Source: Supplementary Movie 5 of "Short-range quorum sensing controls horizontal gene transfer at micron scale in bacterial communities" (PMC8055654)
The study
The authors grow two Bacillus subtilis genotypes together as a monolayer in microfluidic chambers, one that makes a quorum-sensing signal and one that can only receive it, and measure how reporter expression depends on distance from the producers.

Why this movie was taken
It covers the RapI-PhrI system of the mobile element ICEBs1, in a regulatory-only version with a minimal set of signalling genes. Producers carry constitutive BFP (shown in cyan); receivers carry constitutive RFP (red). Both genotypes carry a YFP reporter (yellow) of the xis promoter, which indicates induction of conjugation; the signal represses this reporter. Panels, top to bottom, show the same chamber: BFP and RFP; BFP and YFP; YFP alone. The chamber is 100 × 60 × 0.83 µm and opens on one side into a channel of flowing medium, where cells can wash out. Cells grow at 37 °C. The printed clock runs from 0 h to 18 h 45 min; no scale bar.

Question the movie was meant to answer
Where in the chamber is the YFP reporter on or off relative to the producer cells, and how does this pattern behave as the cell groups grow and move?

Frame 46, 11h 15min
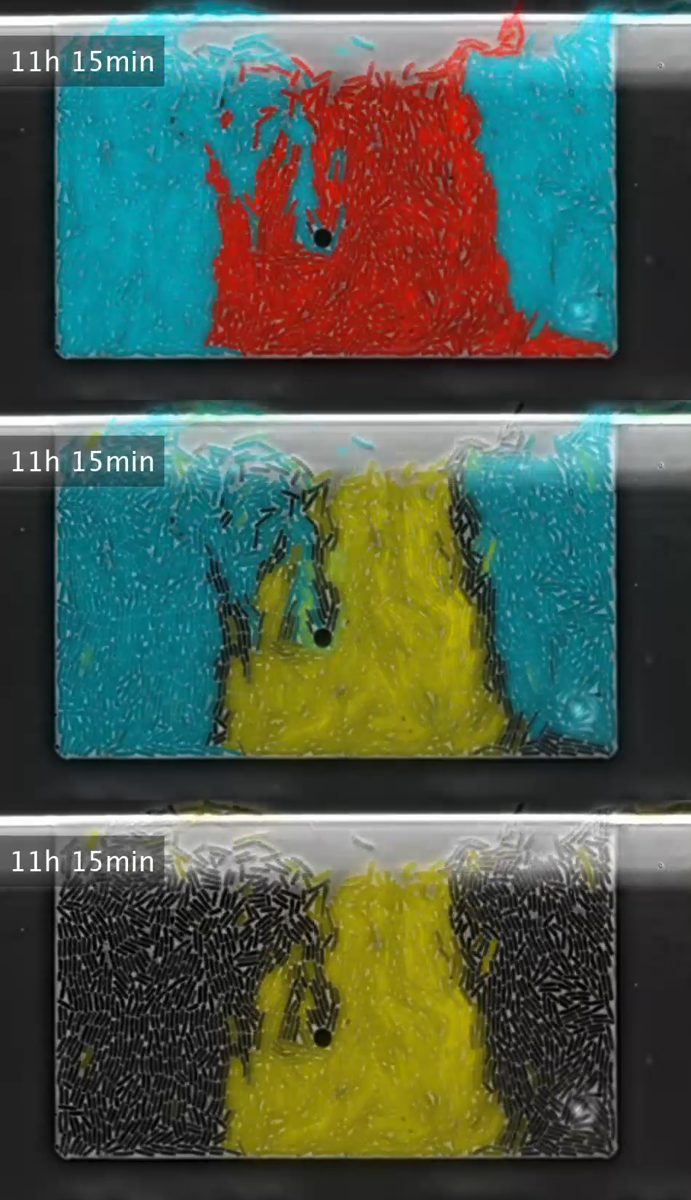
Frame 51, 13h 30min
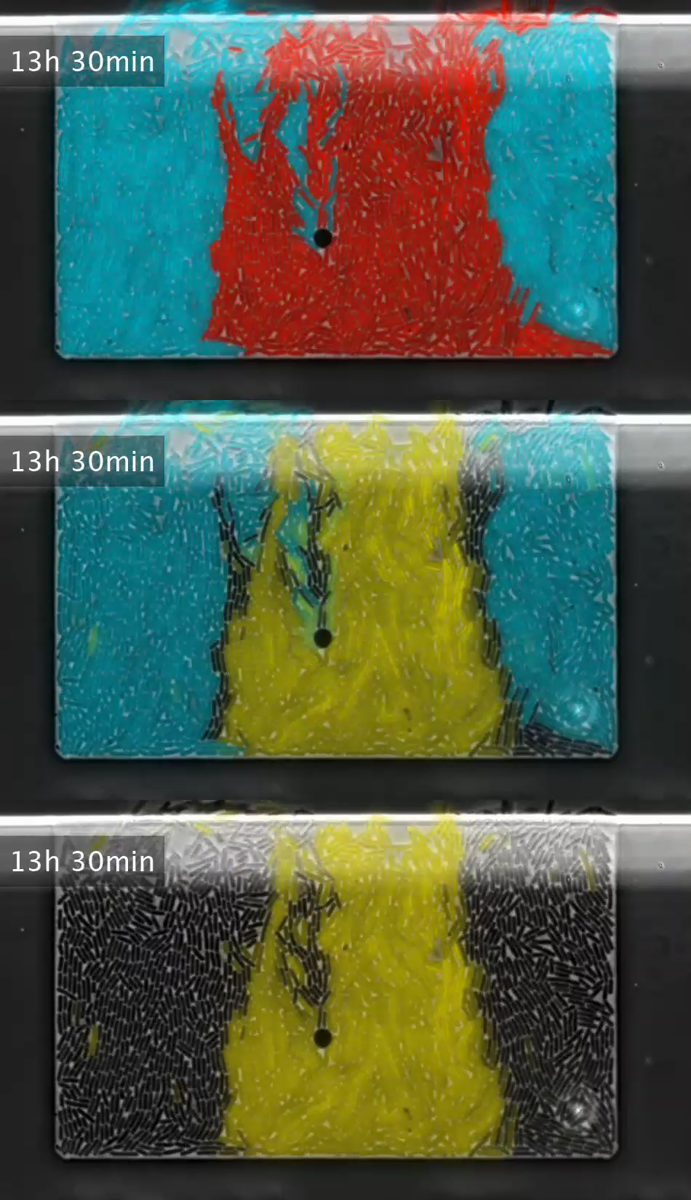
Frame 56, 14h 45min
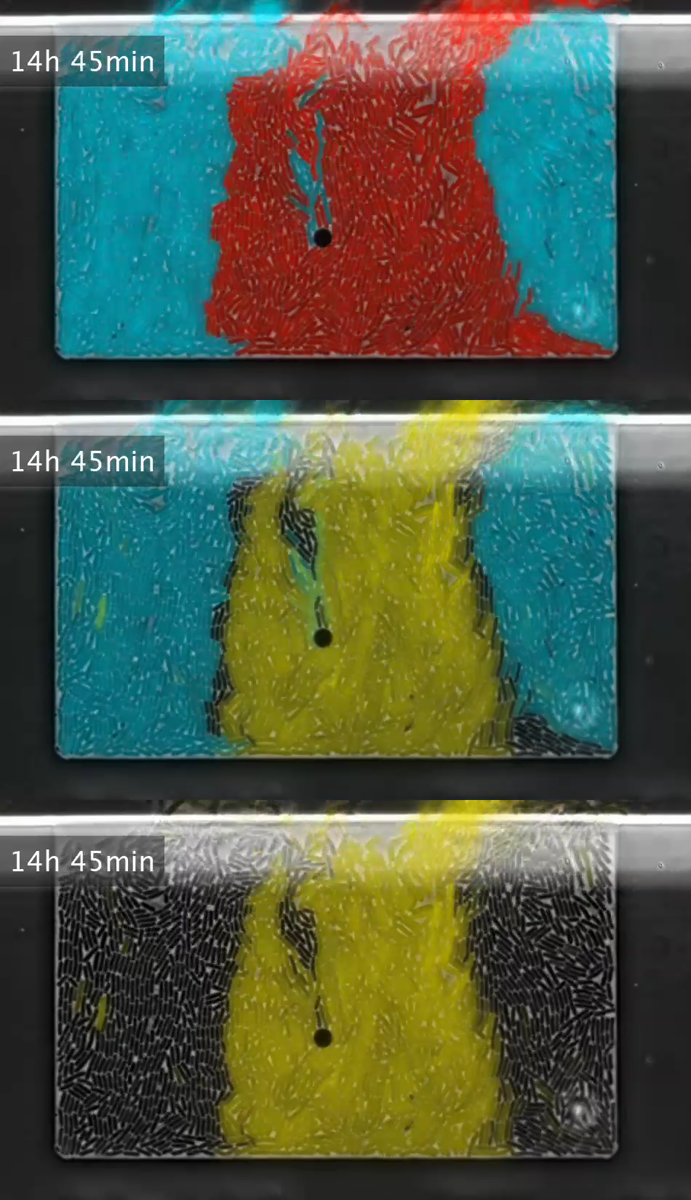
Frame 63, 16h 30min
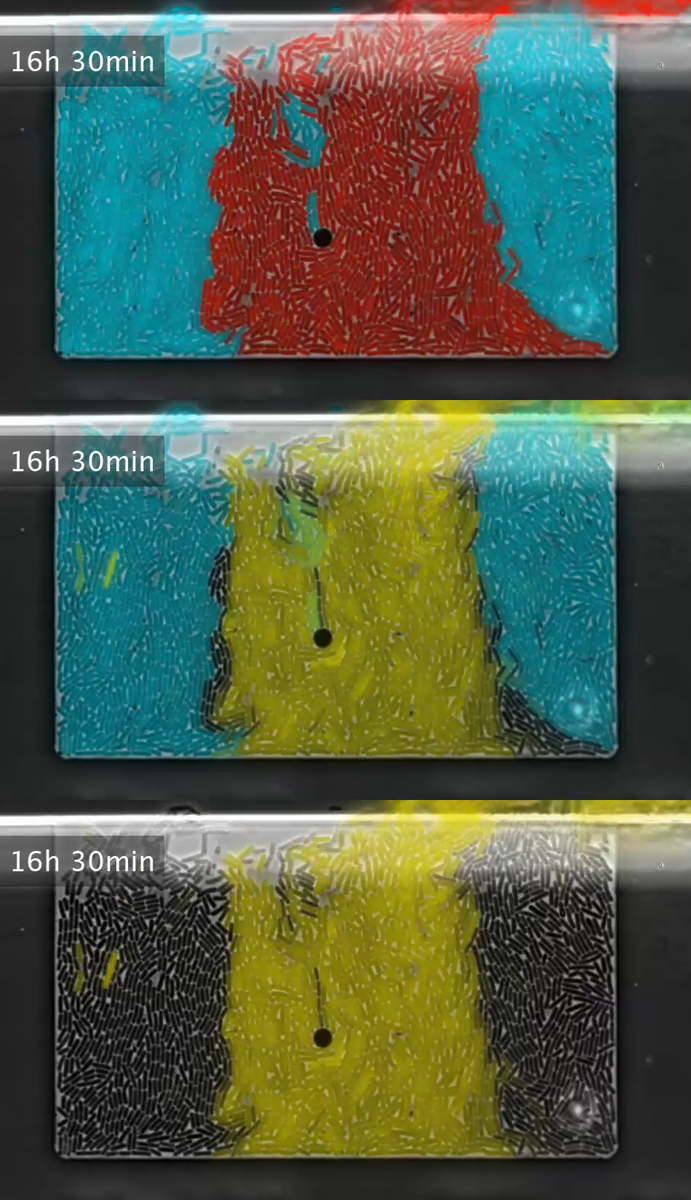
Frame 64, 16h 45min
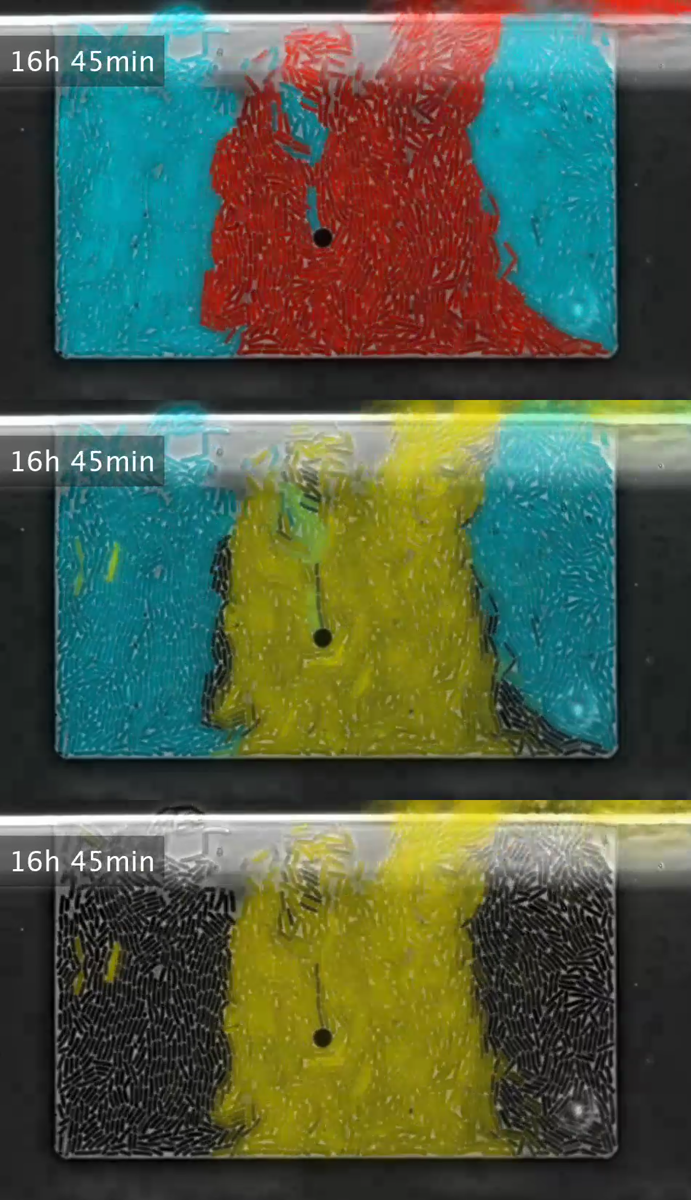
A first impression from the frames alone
A producer surrounded by dark producers switches on xis and elongates without visible division. Seen: the cell rises from no detectable YFP to above the receiver-interior level and lengthens to over 8 µm, while the producers around it stay dark at about 3 µm. Established: PhrI inhibits RapI, and the SOS route activates ICEBs1 without RapI (PMC4595007); SOS also delays division. Inference: PhrI shortage is unlikely this far from receivers, and YFP made from zero cannot be carry-over. DNA damage, loss of Opp import, a RapI burst or a mutation could bypass the signal in one cell. The elongation favours damage but does not prove it.

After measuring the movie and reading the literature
Lone bacterium activates mobile DNA and stops dividing
Deep inside a crowd of signal-making bacteria that should keep a mobile DNA element silent, one cell switched on the element's reporter and grew from about 3 to 8 micrometres in seven hours without visibly dividing; the authors had already suggested that such rare cells have damaged DNA, and this movie cannot test the cause.

The cause of this event cannot be tested here: there is no SOS reporter, recA mutant or septum marker. What can be checked is the event, and it is real, in one cell.

Far inside the left producer mass, where PhrI should silence xis, one cell switches on. It is cyan and not red and lies 12.5-22.7 µm from receivers; the paper's zone of inhibition averages about 6.7 µm. YFP is absent at frames 41-42, appears at 43 and rises; integrated signal grows about 30-fold, so it is made, not inherited. It ends in the upper receiver range, not clearly above it. Printed hours are wrong but frame order is right, 15 min each.

From frame 44 to 72 the cell lengthens from 2.8 to 8.0 µm end to end; my earlier 8.7 µm was inflated. Its rate, 0.113 ± 0.006 per hour, matches local tissue expansion, 0.112 ± 0.008. Growth is ordinary; one or two divisions are missing. No gap crosses it, while a neighbouring on-cell visibly divides. A septum without constriction would escape notice.

Does this generalise? Only partly. In Movie 5, 5 of 8 isolated-on lineages exceed the longest dark object, 4.53 µm among 1,379 pooled over frames; 3 of 8 do not. The dark census recovered only 10 of 40 injected long rods, so this contrast is suggestive. Of two lineages followed long enough, one divided. Tracks in Movies 6 and 7 are too short to score; Movie 4 has no isolated-on producers.

Switching on at normal length and then missing division suggests a shared upstream cause. RecA can activate ImmA without RapI, and SOS induces the division inhibitor YneA. The strain holds only regulatory genes, making an element-encoded arrest like Tn916's unlikely. I give DNA damage about 50%. RapI noise, competence or a chance septation defect remain possible, and the dividing neighbour shows that being on does not itself prevent division.

The source paper got there first on the main point: its Supplementary Discussion proposes that the few inducing cells in large producer clusters do so through DNA damage, and Fig. 4d and Supplementary Fig. 21b contain that residual class. In what I read I found no cell length or division data. What remains is modest: one timed example with a phenotype in the predicted direction. Scoring length against YFP in the paper's segmented cells, plus a recA mutant, would decide it.

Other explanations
1. RapI burst, poor Opp import or poor PhrI action, with an independent division delay (20%). For: rapI-phrI driven by only 10 µM IPTG; 3 of 8 on-lineages are not long and one divides. Against: does not by itself predict missed division.
2. Competence (ComK), which blocks division (PMC12403567, abstract only) (10%). Against: competent cells usually slow growth (established knowledge); this one does not.
3. A septation defect unrelated to xis (8%). Against: YFP rises first; long cells recur among on-cells.
4. Heritable mutation (5%). No way to test without dividing descendants; ancestry of the two neighbouring on-cells not traceable.
5. Two or more cells with an unresolved septum (7%). Against: neighbour's division is resolved at the same scale; but non-constricted septa are invisible.
6. Receiver, carry-over, splice or clock artefact: excluded.

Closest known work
Nearest: PMC8055654 (source, opened): same rare on-cells in producer clusters and the DNA-damage hypothesis. Left as new: one cell's time course and its missed division.
PMC9632896 (opened passages): 31 of 34 B. subtilis cells with activated Tn916 did not divide. Same outcome, but with a full active element.
PMC11841131 (opened passages): single-cell PyneA reporter; activating ICEBs1 raises SOS in a subpopulation; Pxis opens through ImmA by RecA or RapI. Differs: full element, RapI-driven, no producer crowd.
PMC4595007 (opened passages): DNA damage and RapI independently cleave ImmR.
PMC13396833 and PMC12403567 (not opened, abstracts only): YneA blocks division; comK overexpression blocks division.

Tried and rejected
Splice or clock artefact: order is right, labels wrong. Reporter build-up through slow growth: the cell elongates at tissue rate. Septum from phase under yellow: contrast too low. Census of long dark cells: injected control recovered 10 of 40, so used only for typical lengths. Ellipse-fit lengths replaced by end-to-end lengths. Movie 7 on-donor lengthens and vanishes between frames 4 and 5, possible lysis or washout of view; single case, undecided. Faint or early blobs can be blurred (width up to 2.5 µm), so their first lengths are unreliable.

